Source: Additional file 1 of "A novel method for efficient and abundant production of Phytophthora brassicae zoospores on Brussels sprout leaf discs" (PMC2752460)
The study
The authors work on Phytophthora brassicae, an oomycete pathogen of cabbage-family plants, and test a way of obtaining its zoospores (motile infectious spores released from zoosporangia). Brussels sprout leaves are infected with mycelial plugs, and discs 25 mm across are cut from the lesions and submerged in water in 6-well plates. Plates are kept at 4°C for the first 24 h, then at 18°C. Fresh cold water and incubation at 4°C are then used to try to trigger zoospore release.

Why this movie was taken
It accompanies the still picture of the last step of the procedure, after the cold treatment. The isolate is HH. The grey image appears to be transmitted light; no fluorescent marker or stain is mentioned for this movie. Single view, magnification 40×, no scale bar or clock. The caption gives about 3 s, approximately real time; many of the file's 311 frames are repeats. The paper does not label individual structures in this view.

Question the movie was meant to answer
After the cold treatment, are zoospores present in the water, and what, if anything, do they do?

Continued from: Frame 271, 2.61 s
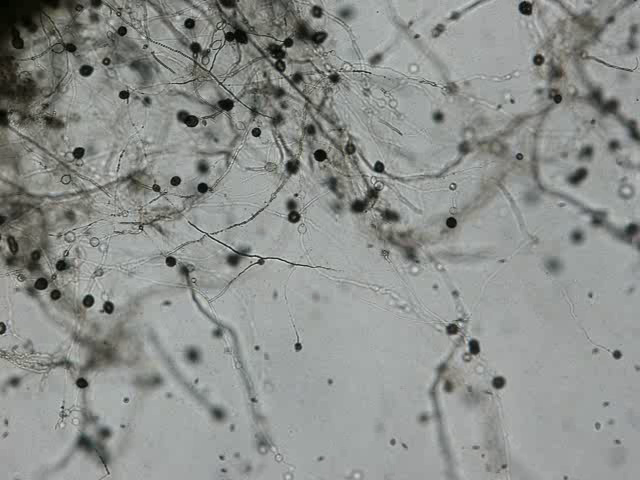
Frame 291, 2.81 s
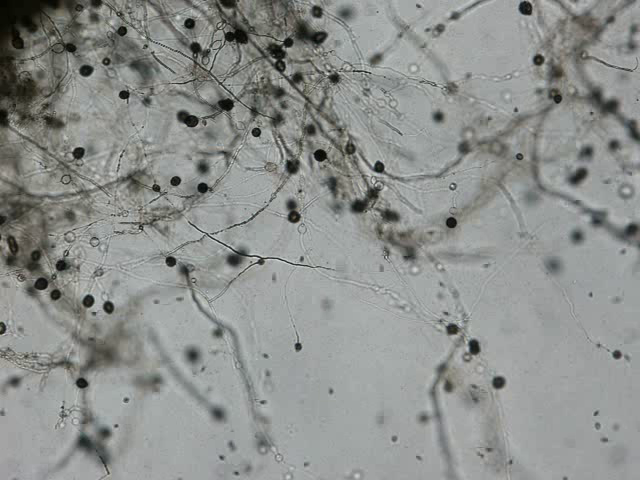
The zoospores are still swimming, and the cell that had paused on the thick lower hypha is on the move again. It stretches out across the hyphal edge and now lies just outside it, about a body length away and slimmer in outline. The movement is continuous, so it was resting or turning rather than encysting.

Between that hypha and the leaf-side mycelium, the two zoospores that met head-on pass each other: their joined outline lengthens and then becomes two small cells a few body lengths apart. Both were seen arriving from opposite sides, so this is a crossing and not division.

Beside a dense leaf-side sporangium, a small cell moves from the rim to just clear of it. This is the rim opposite the one where a zoospore slid out of sight at about 2.3 s, so that visitor has most likely passed above or below. The sporangium stays full and no other cells follow. The round cell left of the thick hypha still holds its place, now for longer than the pausing cell did, and remains a cyst or resting-cell candidate.

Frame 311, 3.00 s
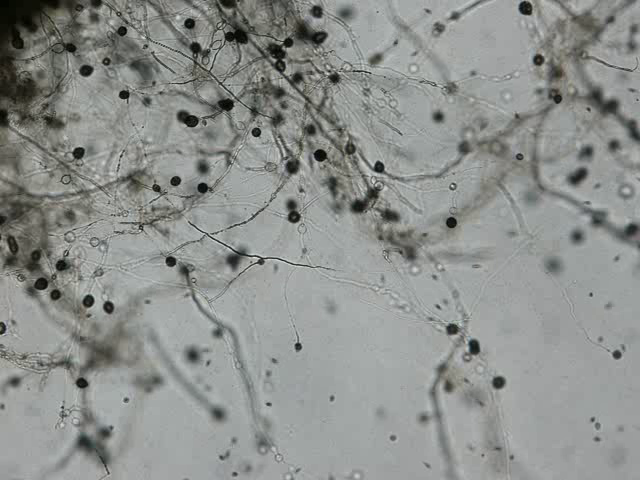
The zoospores are still swimming, and the last paths fit the earlier readings. The cell beside the thick lower hypha slips about a body length farther clear, so it had paused there rather than encysted. The two cells that parted between that hypha and the leaf-side mycelium keep separating, one toward the mycelium and the other toward the hypha, each holding the heading it had before they met, which confirms a crossing. Beside the right-hand stalked sporangium, one zoospore that came in from the open water skims along the wall and past it, while another crosses the stalk and moves away. Close passes like these look like release in a single frame, but this sporangium also stays dense. The round cell between the lower hyphae still does not move, though no cyst wall is resolved.

The dense sporangia stay full. Over these three seconds, the movie therefore shows motile zoospores after the cold treatment, swimming independently among a few still cells, but not their release. Release probably occurred earlier. Linking it to chilling needs the study's comparison, and many sporangia apparently remain undischarged.

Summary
*Phytophthora brassicae* has grown from what is probably the leaf piece into water, and its hyphae bear dense round to ovoid bodies, probably zoosporangia (0.00 s). In *Phytophthora* generally, chilling makes the sporangial cytoplasm cleave into wall-less, biflagellate zoospores that leave through the apex, swim on stored reserves, then encyst. The movie catches the swimming stage. By 0.19 s many small free cells move independently while hyphae and stalks stay put. Over the whole movie their headings spread evenly, so there is no net flow, and a typical swimmer covers about seven body lengths per second. Most swim in fairly straight runs and some turn sharply, the run-and-turn pattern known from other *Phytophthora* species (PMC11554144). Swimmers change outline, probably by rotating (0.58–0.77 s), and cross and part again (0.97–1.16 s; head-on at 2.61–2.81 s). Several pass beside or across dense bodies and emerge on the far side (1.16–1.74 s at the stalked one), which mimics release. One that paused on a hypha (2.44–2.61 s) had left by 2.81 s. A few round cells, including one near the lower hyphae, never move. No dense body visibly pales or discharges, so release probably came before filming. The missing scale bar rules out an absolute speed.

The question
Zoospores are present in the water after the cold treatment, and most swim actively on independent paths; a few still cells may be cysts, resting cells or dead cells. The movie answers this clearly for presence and motility: the small free bodies, already dispersed at 0.00 s, have moved to new positions at 0.97, 1.74, 2.32 and 3.00 s, while the mycelium stays fixed. Identification rests on size, setting and self-propulsion, since flagella are not resolved. The movie does not show the cells leaving sporangia, nor that cold caused release, because there is no view before treatment or of an unchilled control. It also gives no yield.

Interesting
1. Many dense bodies stay full among free swimmers (0.00–3.00 s), and they are small, typically only about one and a half zoospore lengths across. Sporangia may be small and respond asynchronously, but some bodies could be oogonia, oospores or hyphal swellings, and I cannot separate these here. Persistence is clear; the cause is uncertain. Follow individual bodies from before chilling for hours, with nuclear and wall stains.

2. At least three rounded cells, one near the lower hyphae, keep their places throughout while swimmers pass. Some zoospores may encyst early, shortening the supply of motile inoculum. Stillness is clear; encystment is only moderately likely, because another round cell that looked still over short intervals was slowly wandering. Stain walls with calcofluor white, add a viability dye, and film until germ tubes form.

3. Many hyphae look pale and empty, while some hold dark, sometimes beaded contents. Cytoplasm may have moved into the sporangia, although ageing, damage or gas-filled dead hyphae could look similar. This is a guess with low confidence. Film labelled cytoplasm or nuclei during sporulation and test hyphal viability.

